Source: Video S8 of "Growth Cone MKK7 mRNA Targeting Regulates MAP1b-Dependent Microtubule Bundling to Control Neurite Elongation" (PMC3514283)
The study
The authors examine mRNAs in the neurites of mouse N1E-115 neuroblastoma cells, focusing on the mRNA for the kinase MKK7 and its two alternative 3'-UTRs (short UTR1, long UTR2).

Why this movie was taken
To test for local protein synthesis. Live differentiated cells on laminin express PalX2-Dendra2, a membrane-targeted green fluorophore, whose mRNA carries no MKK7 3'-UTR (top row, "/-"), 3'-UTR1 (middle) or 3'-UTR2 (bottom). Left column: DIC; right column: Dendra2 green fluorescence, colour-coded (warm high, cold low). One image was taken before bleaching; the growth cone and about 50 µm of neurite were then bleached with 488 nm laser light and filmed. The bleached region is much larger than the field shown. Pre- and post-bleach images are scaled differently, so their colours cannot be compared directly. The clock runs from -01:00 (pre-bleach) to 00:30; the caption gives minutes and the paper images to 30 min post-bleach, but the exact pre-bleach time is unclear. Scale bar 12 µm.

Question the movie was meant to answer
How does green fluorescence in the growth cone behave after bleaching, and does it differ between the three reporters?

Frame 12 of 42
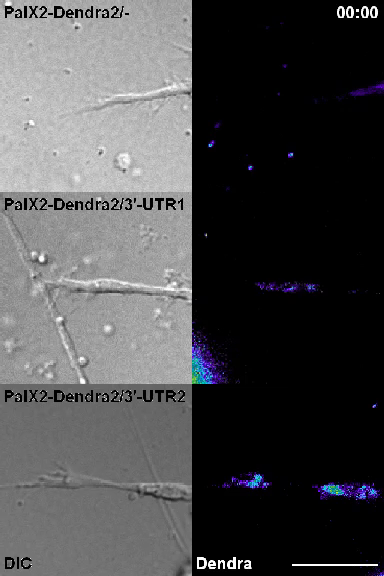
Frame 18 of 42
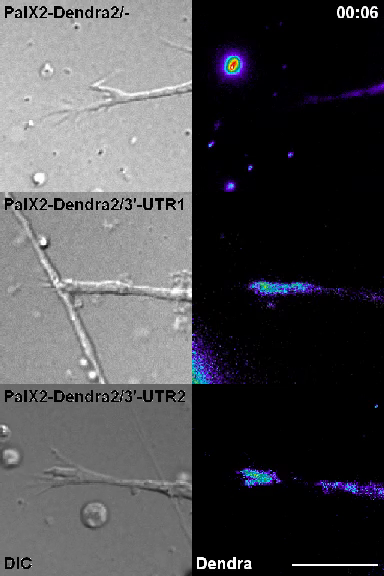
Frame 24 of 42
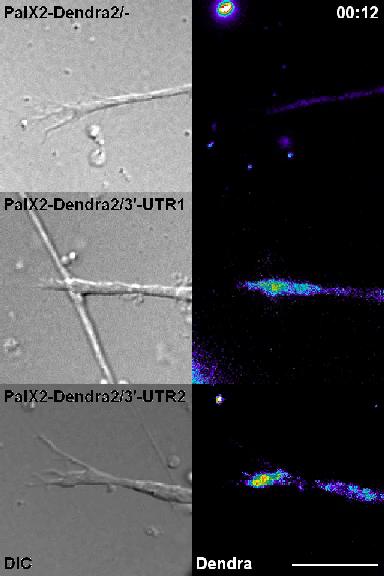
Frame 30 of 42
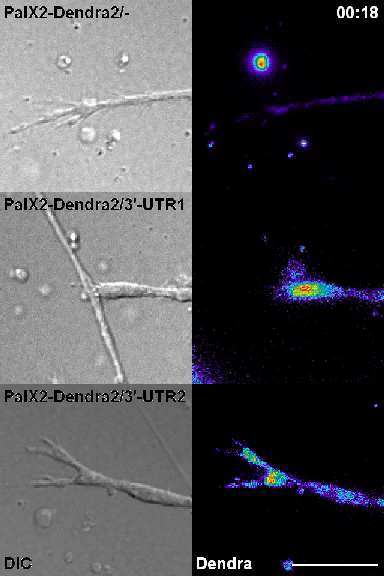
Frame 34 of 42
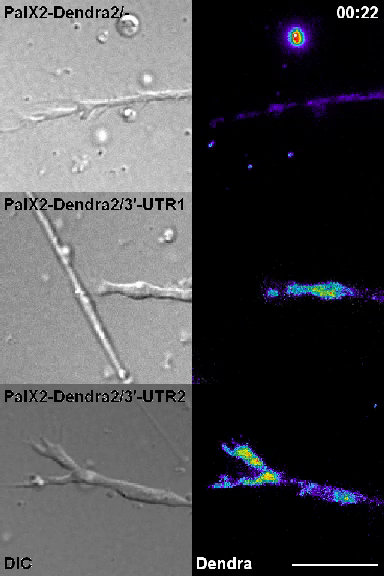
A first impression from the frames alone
The UTR1 pool stays compact for nearly half an hour and moves as a unit instead of spreading backward. In the frames, the UTR1 signal stays within several micrometres of the tip while the shaft behind remains weak. The pool shifts toward the soma with the retracting tip, then forward with the re-spreading fan. A freely diffusing pool should broaden. As an illustrative estimate, a spread (s.d.) of about 4 µm after 30 min would need an effective diffusion coefficient near or below 0.005 µm²/s, which seems slow for a lipid-anchored protein. So the reporter may sit in vesicles or endosomes, be held behind a barrier at the growth-cone neck, or be replenished locally. A thicker tip that holds more membrane is the plain alternative.

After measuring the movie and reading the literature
Glowing pool at neurite tip follows tip shape
In the one neurite available, green signal returning after bleaching stays within a few micrometres of the tip on the display, but it keeps growing and splits into two spots instead of moving as one, so the movie does not show that the protein is stuck there.

What cannot be settled here comes first: cause. Raw profiles with background, a membrane dye, tip-only photoconversion and translation block in this cell are all missing, and the evidence is one UTR1 neurite with one retraction.

A membrane-anchored green reporter was bleached, and the first reader saw the returning signal stay compact at the UTR1 tip and move as a unit, suggesting trapping.

The compactness is there on the display. The thresholded spread stays at 2-4.7 µm over frames 13-38 with no widening, and the shaft shows about a tenth of the peak. During retraction the peak travels 7 µm in 7 minutes; stage drift does not explain this.

Two parts fail. The pool is not a fixed quantity: its signal rises three- to fourfold, and the shaft also brightens from below the black cut-off. A spread estimate for a conserved pool therefore does not apply. And the forward step is not a rigid shift: in 5 of 5 frames 34-38 two peaks 5 µm apart coexist, the distal one growing and the proximal one fading, in 9 of 9 settings. It is not a clean transfer either. The sum jumps 29% from frame 33 to 35, with little proximal loss; only frames 35-38 look like exchange. Diffusion, flow, local gain and loss, and focus all remain possible, so no D is claimed.

Why does it look confined? The likeliest answer, about 65%, is ordinary: continued distal gain, wide-field brightness that follows thickness, and clipping. Width and fluorescence correlate positively in 20 of 26 frames and in 10 of 10 during retraction and re-spreading; six early frames go the other way, and the proximal bulge dims by half at constant width, so shape is not the whole story. A simple model shows clipping of 30-50% of the peak changes the inferred D five- to tenfold. Fig 6B's modest gain over F0 against a nearly black first frame suggests such a pedestal (inference). Some true distal enrichment probably remains, since the pre-bleach shaft was relatively brighter and the one UTR2 cell also gains distally. That is the assay's stated premise of slow diffusion.

A neck barrier would have to travel with the bulge, and a known septin barrier delays an inner-leaflet marker by about a second. A vesicle store is unlikely, though Video S7 contains bright dots despite its legend.

The paper plots growth-cone means only. The nearest opened study, PMC3404055, uses the same limited diffusion in sensory axons. What is left is a minor single-cell description.

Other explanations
1. Slow lateral diffusion from a distal source as the main cause of compactness, 15%: the authors assume ~50 µm/h. For: distal gain in 1 of 1 UTR1 and 1 of 1 UTR2 cells. Against a very low D: the shift over 5 µm, with the caveats above. 2. Barrier at the growth-cone neck, 4%: for, sharp display drop behind the pool; against, its edge travels with the bulge, the shaft brightens, and unbleached signal is continuous. A septin barrier for an inner-leaflet marker at spine necks only lengthens recovery half-time from 3.6 to 4.7 s (PMC4262254), a different structure but far from 30 min. 3. Vesicle or endosome store, 4%: for, Video S7 shows persistent bright dots by eye in the UTR1 and control neurites despite its legend; an automatic count gives 0-7 spots per frame in 3 of 3 panels, an upper limit since filopodial bases count too. Against: most reporter there is smooth and the S8 pool is diffuse. 4. Incomplete bleaching or dark-state recovery, 2% as sole cause, likely contributor: residual tip signal at frames 12-13 and a 33->122 jump in one minute; against, a rise for 25 min and anisomycin sensitivity of group means. Remainder, about 10%: focus change, debris light or something not considered.

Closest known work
Nearest opened: PMC3404055 (passages): diffusion-limited myristoylated mCherry/eGFP in DRG axons, terminal-axon FRAP recovery blocked by translation inhibitors; same logic, other cells, no pool followed through shape change. PMC13440112 (passages): myristoylated Dendra with 3'UTRs, growth-cone FRAP, anisomycin; region means only. PMC4262254 (passages): septin barrier for membrane markers, spine necks, seconds. PMC3337222 (passages): membrane retrieval in Xenopus growth cones; its reference list cites opposite reports of axonal membrane flow (Popov 1993; Dai and Sheetz 1995), not opened. PMC3514283 (opened): the source. Left as new: only a single-cell description of the pool during one retraction and re-spreading.

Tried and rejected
Rejected after re-check: my earlier wording that the forward step was largely transfer with a steady sum; the sum jumps 29% at frames 33-35. Total-field s.d. and FWHM: upset by particles and early noise. DIC width as a thickness normaliser: upset by the crossing neurite and debris, used only as a correlation at px 95-158. Absolute D: rejected because of clipping and continuing gain. Pre/post absolute intensities: different scales. DIC registration failed in a check, was repeated in a check, and is reliable only from about frame 28. Colour inversion is approximate.

